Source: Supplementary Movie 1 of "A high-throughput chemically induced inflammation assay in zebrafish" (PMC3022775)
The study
The authors add copper sulfate to the water of living zebrafish larvae and examine the behaviour of innate immune cells. Earlier work had shown that copper kills cells of the neuromasts, small clusters of mechanosensory hair cells and accessory cells spread along the lateral line on the body surface.

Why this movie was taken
To follow immune cells live under copper. The larva is BACmpx::GFP, which labels myeloid leukocytes (most likely neutrophils). Neuromasts are stained with the dye DiOC6(3), which also labels individual chemosensory cells on the skin. GFP and DiOC6 appear in the same channel, shown in grey without pseudocolour. Red arrows mark neuromasts; two GFP-labelled cells were coloured red by the authors so they can be followed. Trunk and part of the tail, anterior to the left. The larva was mounted in agarose with 50 µM CuSO4 and imaged immediately, ×20 objective, one image every 90 s for 150 min according to the methods (the caption says 2 hours). No clock or scale bar; exact age not stated.

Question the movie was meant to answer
How do the labelled leukocytes and the neuromasts behave over time during copper exposure?

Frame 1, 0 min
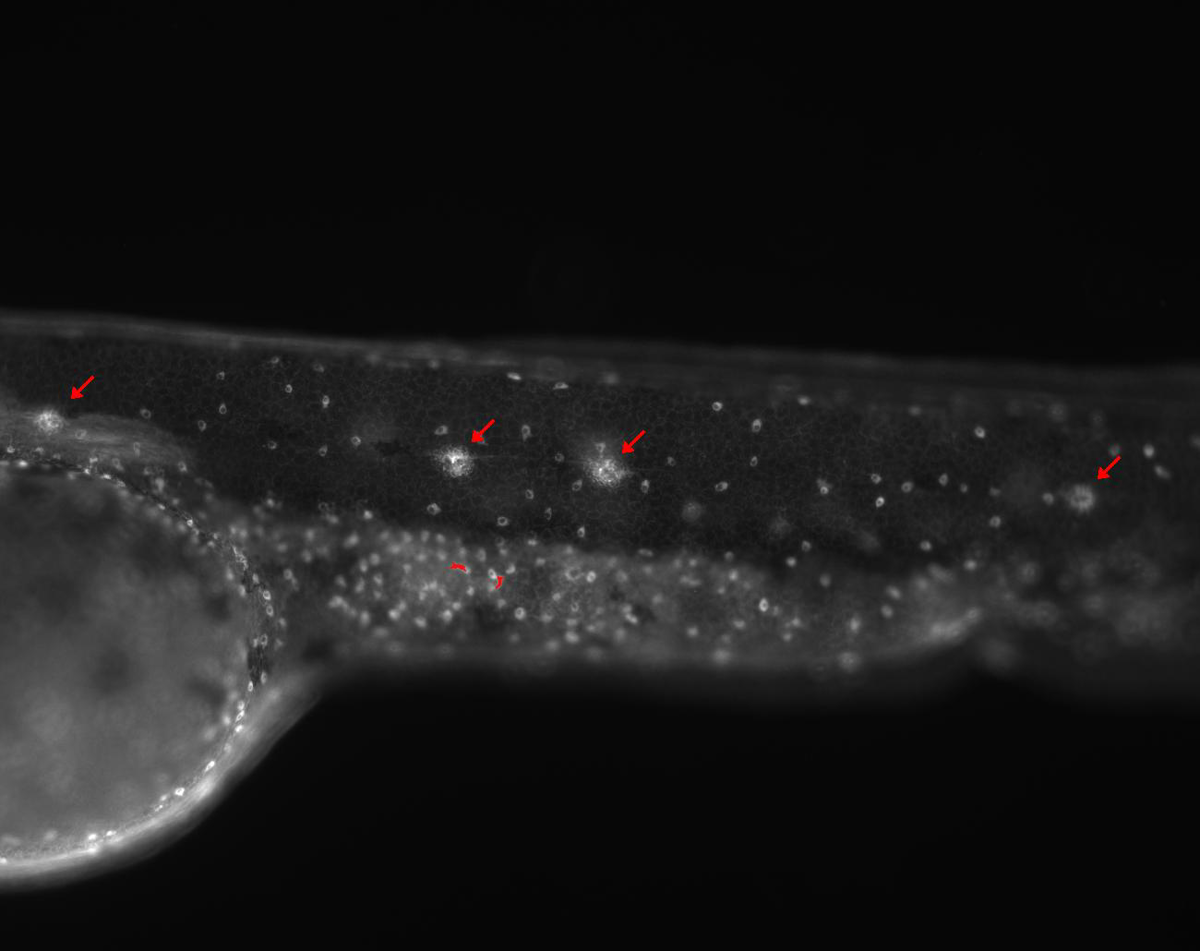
The larva's flank carries two systems that copper should bring together: surface sense organs and roaming innate immune cells. Each neuromast is a cluster of mechanosensory hair cells ringed by accessory cells, which detects water movement and is exposed directly to whatever is dissolved in the water. DiOC6(3) is known to accumulate in internal membranes and energised mitochondria, so strong staining suggests living, active cells, though it is not a direct viability test. The mpx-positive leukocytes, most likely neutrophils, normally crawl through tissue and turn toward damage signals. Earlier work showed that copper kills neuromast cells; this movie asks whether leukocytes respond, and when.

At the start the four arrowed neuromasts are still compact, bright clusters strung along the flank, with no obvious breakup. Single stained cells, many with a dark centre that is probably the nucleus, dot the intact skin and crowd over the yolk extension; besides chemosensory cells, some may be mitochondria-rich ionocytes. Because GFP shares their channel, shape alone cannot separate every leukocyte from them. The two tracked leukocytes are slender and curved, lying in the ventral trunk over the yolk extension, a few neuromast widths from the nearest neuromast. No leukocyte can be made out at a neuromast, but a GFP-positive cell inside so bright a cluster would be hidden, so this is a baseline for the tracked cells only.

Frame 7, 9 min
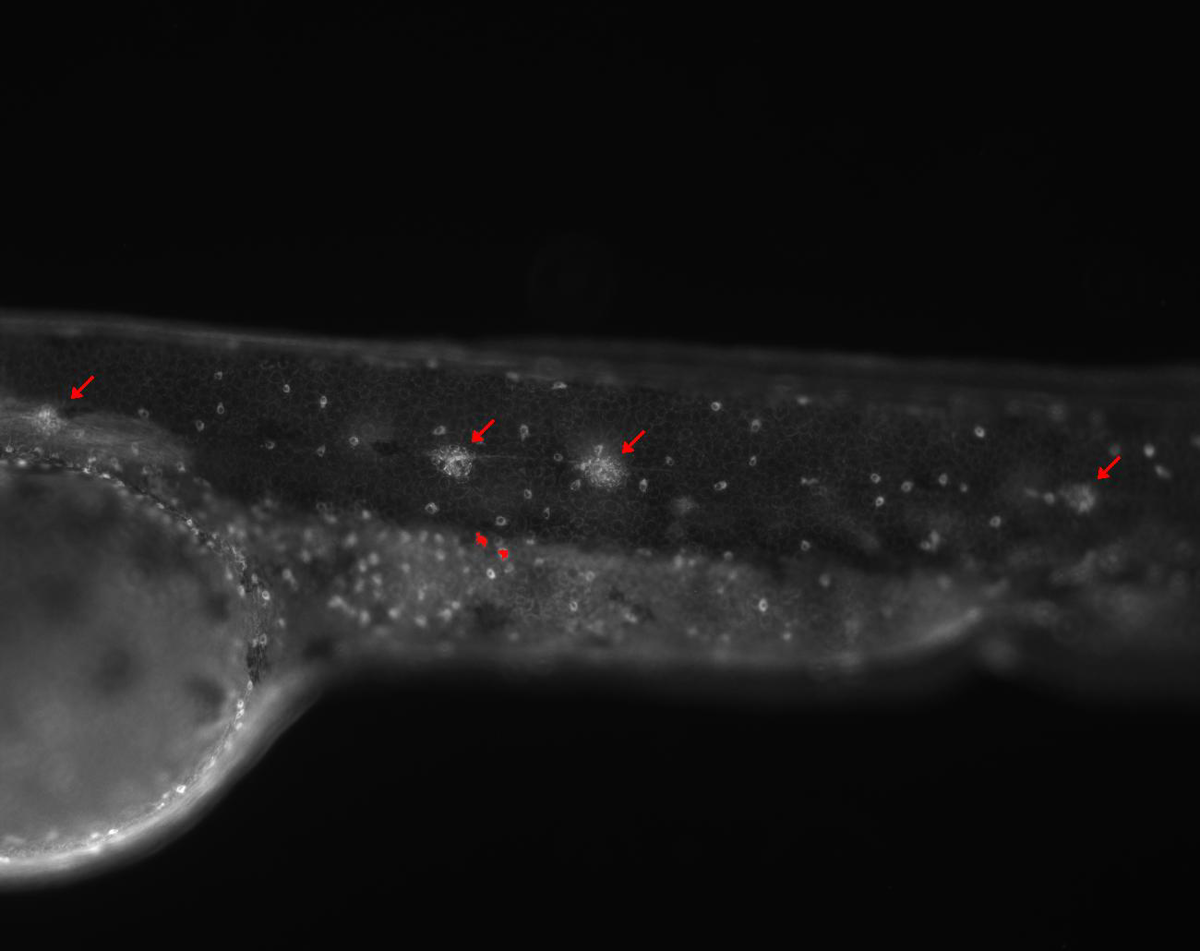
Both tracked leukocytes are now crawling, and they head the same way: dorsally, out of the tissue over the yolk extension and up to its border with the flank that carries the neuromasts. They barely shift for the first 2 to 3 minutes, then each covers roughly one neuromast width while the stained skin cells beside them stay put, so this is active migration. Their outlines switch between slender, forked and compact, as expected of amoeboid cells, in which actin-driven protrusions pull the body forward. The shared heading suggests a common cue, possibly hydrogen peroxide or other damage signals from copper-stressed neuromasts, but ordinary patrolling is not excluded.

A third, untracked body, probably another leukocyte, crawls posteriorly along the flank midline and covers about one neuromast width toward the posterior neuromast, so movement toward these organs may be starting in more than one place.

The neuromasts look looser: the two mid-trunk clusters are broader and more granular, and all four have lost roughly 15 to 25% of their staining. That could be early copper injury, but many skin cells over the posterior yolk extension fade too, so focus drift or bleaching may contribute. No tracked leukocyte has reached a neuromast.

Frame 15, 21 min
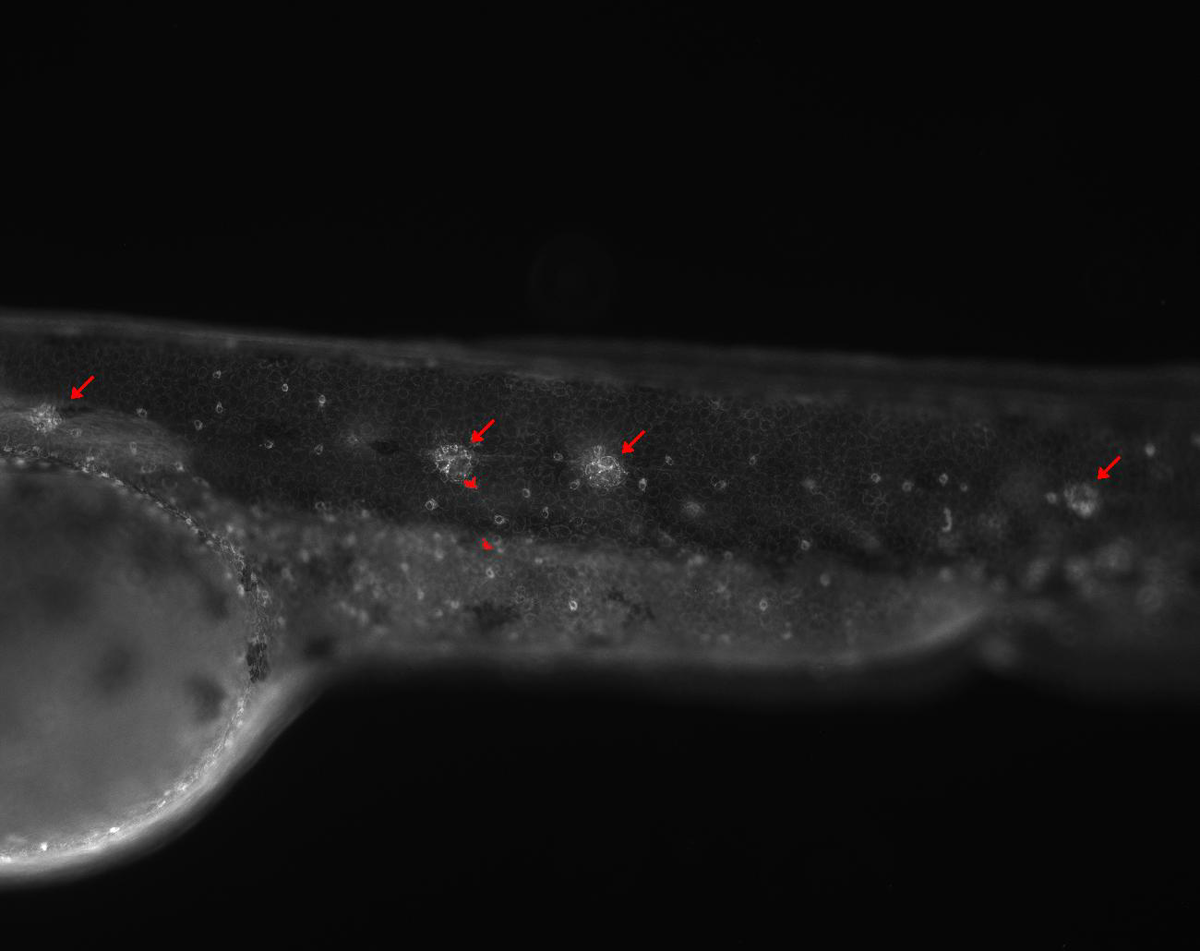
Leukocytes are arriving at injured neuromasts in two separate regions of the flank. The leading tracked cell first crawls posteriorly along the yolk-extension border, then passes close to a single stained skin cell and turns dorsally and anteriorly, reaching the ventral edge of the more anterior mid-trunk neuromast by 21 min. It forks and elongates as it goes, consistent with protrusions repeatedly testing direction. The follower only shuffles along the border and drifts slightly anteriorly, so any cue is not steering both cells equally.

The posterior neuromast gains two probable leukocytes in the same interval. The body crawling along the midline merges with its anterior edge at about 12 to 14 min, and a slender body climbs from the ventral tail tissue and joins its ventral edge at 20 to 21 min, which makes that edge brighter. A bright patch also shifts about inside the second mid-trunk neuromast from 14 min, so a leukocyte is probably already at work there. Arrivals from different directions fit chemotaxis to local injury signals better than chance.

Both mid-trunk neuromasts now show dark gaps between bright strands and granules, most clearly the one the tracked cell approaches. Swelling or loss of copper-injured cells with dye redistribution is plausible, but neighbouring skin-cell outlines also sharpen, so focus contributes.

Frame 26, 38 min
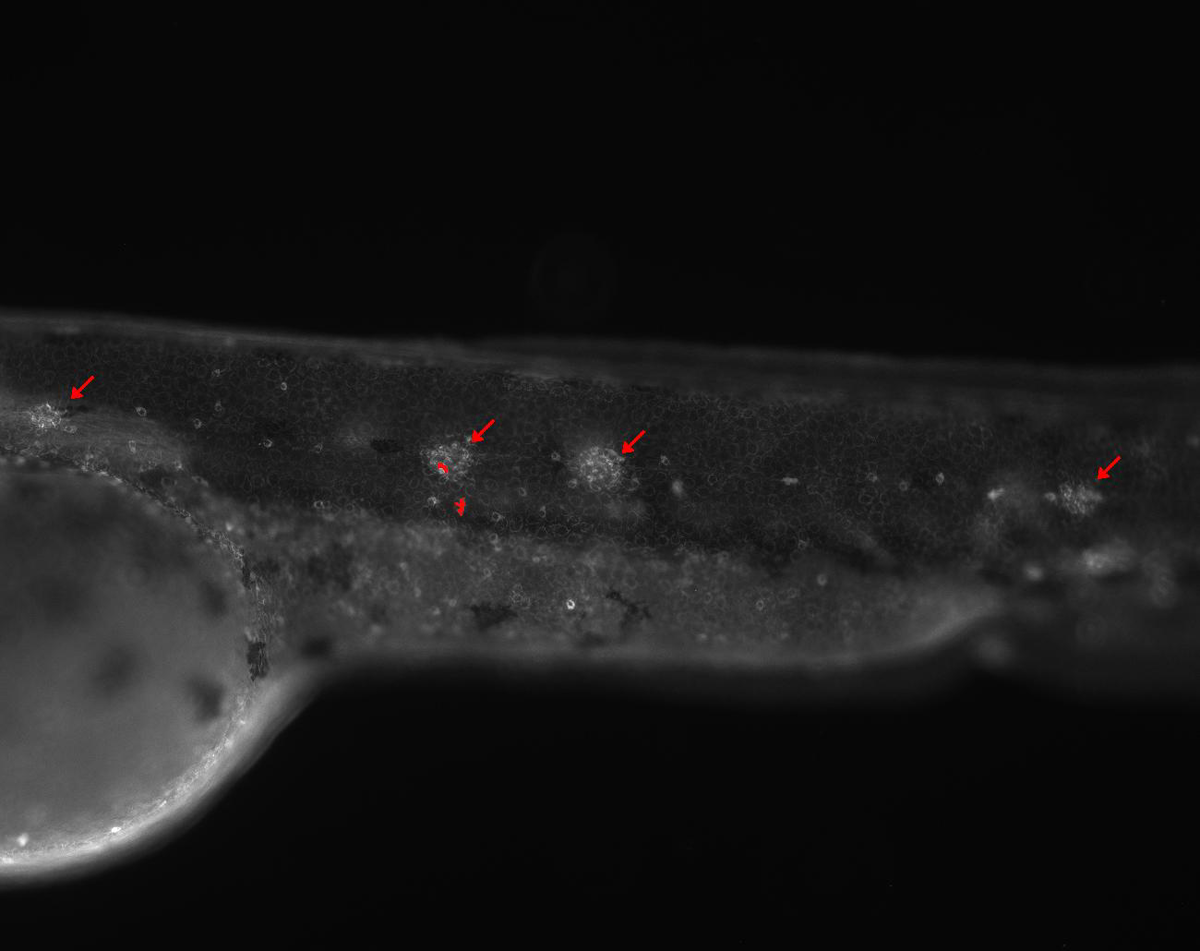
The leading leukocyte has stopped travelling and is working within the neuromast, while its companion now makes for the same organ and a further cell heads for another. By 24 min the leader lies inside the cluster's outline, and it stays there through 38 min, changing from slender to curved to forked as it shifts between parts of the cluster. A patrolling cell would probably have passed on in 14 minutes, so retention strengthens the case for a local damage signal; it may be probing or clearing injured cells, though no uptake is visible, nor whether it lies in or beneath the organ. The follower creeps anteriorly along the yolk-extension border until about 30 min, then turns dorsally and covers more than half of the remaining gap. A strengthening cue, perhaps relayed by the leader, could explain this delay.

On the posterior flank an untracked, forked cell, probably another leukocyte, climbs dorsally, then turns at the midline near 30 min and elongates toward the posterior neuromast. The bright patch inside the second mid-trunk neuromast also keeps moving.

The neuromasts spread as they become more finely granular: the one holding the leader is about 40% wider than at the start, and the posterior one breaks into scattered grains, consistent with progressing copper injury. In other copper-treated larvae hair cells round up, swell and fragment within 40 min (PMC5983416). Many single stained skin cells fade while nearby epidermal outlines stay sharp, so dye loss or bleaching is likelier than focus drift alone.

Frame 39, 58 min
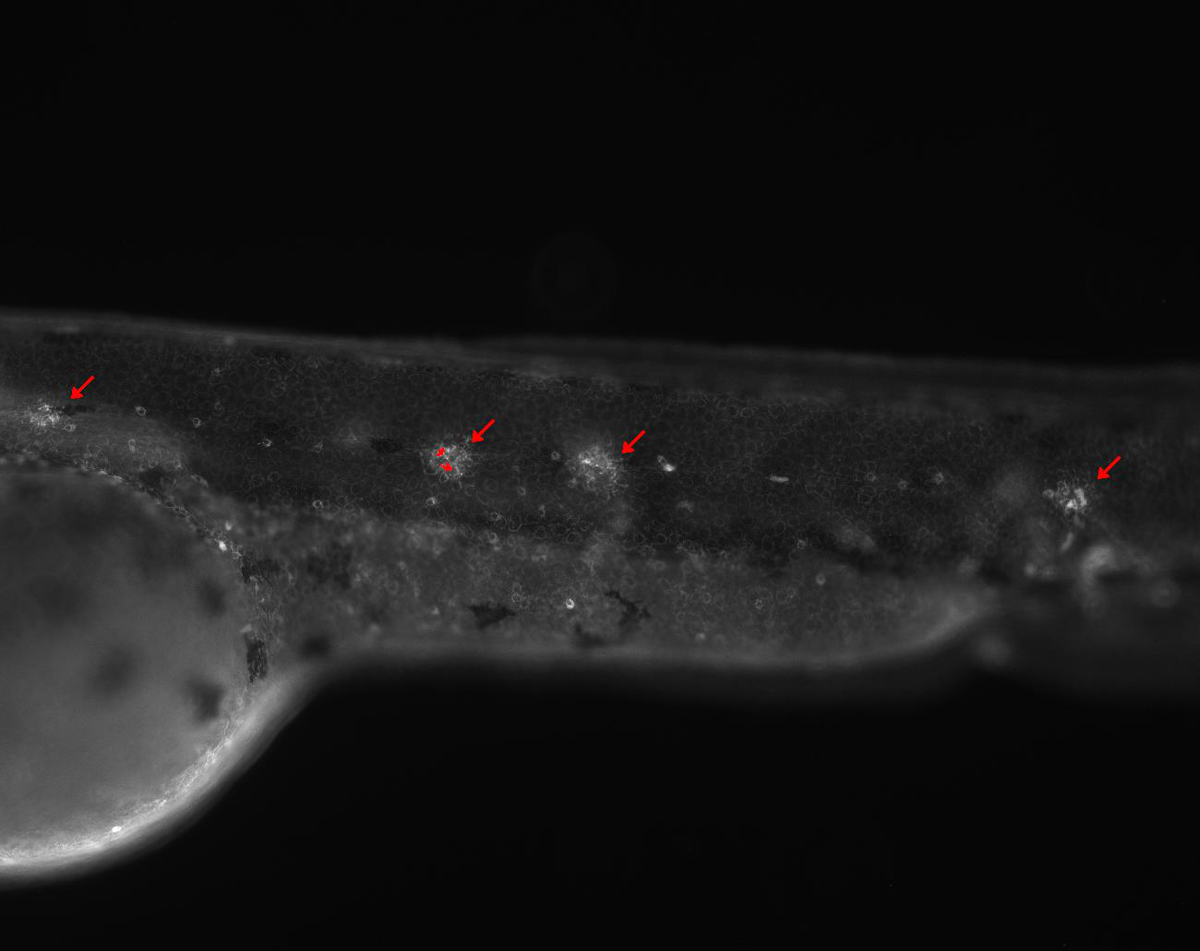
Leukocytes keep gathering at several injured neuromasts, so the response looks general along the flank. The follower stretches into the anterior mid-trunk neuromast at 41 min and is inside its outline by 42 to 44 min. Both tracked cells then stay to 58 min, shifting and reshaping among its grains.

Meanwhile the bright, elongated untracked cell crawls posteriorly along the midline to the posterior neuromast, touches its edge at 44 min and merges with it at 45 min. From 48 min a bright, mobile body moves within that cluster, rounding up and then elongating, and from 56 min another slender body climbs out of the ventral tail tissue toward it. That tissue includes the caudal haematopoietic region, a known neutrophil reservoir, so it is a plausible source. A bright streak also changes place inside the second mid-trunk neuromast, while a compact cell waits just posterior to it.

Convergence on separate organs favours a local damage cue from each neuromast over chance, and shows that relay from the first tracked leader is not required. In other mpx-labelled larvae, most labelled cells stay in the ventral myotomes without copper but form midline clusters matching the neuromasts after 40 min in it (PMC5983416). One spindle-shaped cell here instead shuttles along the midline between organs, so not every responder is captured. The neuromasts remain granular and recognisable, so leukocytes accumulate before any wholesale loss of stained tissue; hair-cell death cannot be judged here.

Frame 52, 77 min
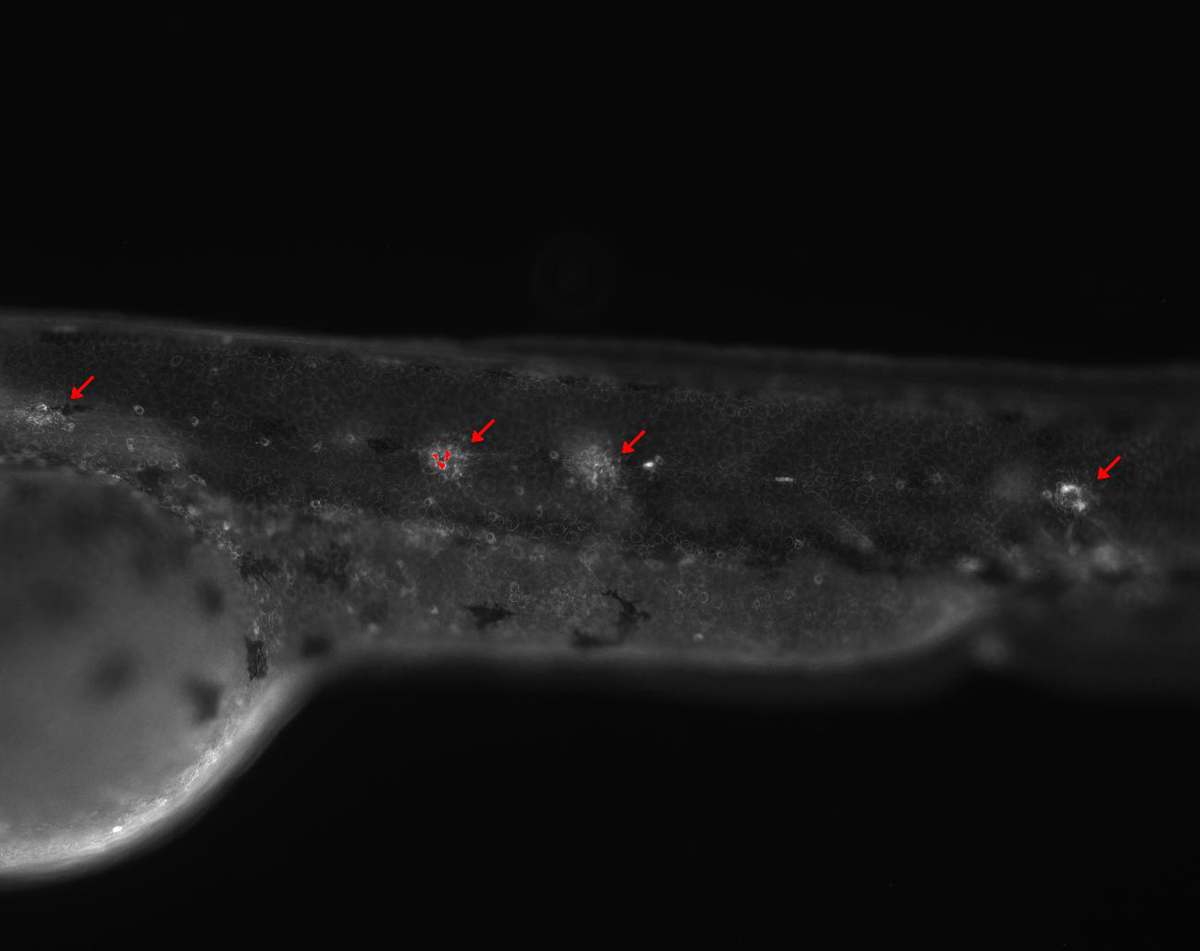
The tracked leukocytes are held at the injured neuromast while staying highly motile inside it, so the organ appears to retain them without stopping their motors. They draw together by 64 min, pack against its posterior-ventral side by 67 min, stretch along its posterior margin at 71 to 74 min, then shorten and turn inward by 77 min. When they touch, the marking no longer separates them, so contact, overlap or shared work on debris cannot be distinguished.

The posterior neuromast gains another probable leukocyte: the slender body from the ventral side enters its outline at 61 to 62 min. The bright bodies inside then form a tighter, shifting cluster, and by 76 to 77 min one slender body extends back out ventrally, so traffic there may already run both ways. Inside the second mid-trunk neuromast a smaller bright patch keeps moving, while just posterior to it the waiting cell creeps closer by only about a third of a neuromast width, changing shape without entering. The most anterior neuromast contains a bright patch that shifts along its posterior side, possibly a leukocyte too.

The midline spindle reverses near 67 min and heads posteriorly again, and at the yolk margin another bright cell heads ventrally, then returns dorsally. Both look like patrolling, so recruitment is uneven. The neuromasts remain granular without disappearing, so retention outlasts their early disruption.

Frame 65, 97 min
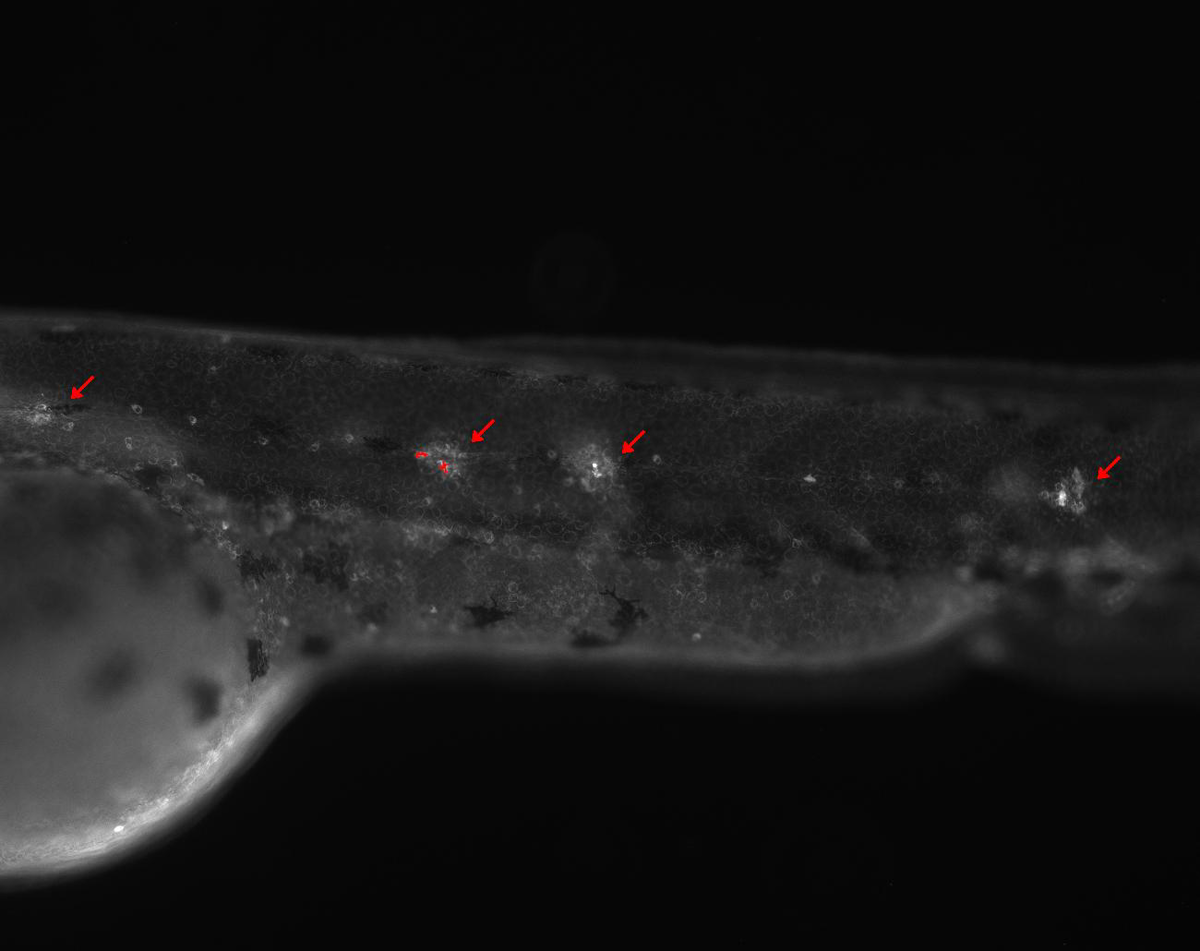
Recruitment continues past 80 min: a further leukocyte enters the second mid-trunk neuromast, and leukocytes make short trips out of their organs and back. The bright cell that waited just posterior to the second mid-trunk neuromast lets go of its position at about 80 min, stretches across the organ's edge at 82 min and is inside by 83 min, so slow creep ended in rapid entry. A moving bright patch was already inside, and at 91 to 92 min two bodies are distinct, one central and one curved at the anterior-ventral edge. Delayed entry could reflect a rising local cue or obstructing tissue.

The most anterior neuromast was also occupied. At 79 min a slender body, probably a leukocyte, leaves it posteriorly, rounds up more than a neuromast width away, and returns to the cluster by 95 min.

Retention at the first mid-trunk neuromast is equally dynamic. The tracked cells separate, regroup in its posterior half by 88 min, then diverge: one reaches the ventral edge at 92 to 94 min and comes back in, and by 97 min one lies at the anterior margin. At the posterior neuromast a body outside the ventral edge comes back toward it by 83 to 85 min, and another stretches dorsally from 89 min. This is wider searching around a cue that still holds the cells. The neuromasts remain granular, so arrival brings no visible clearance yet.

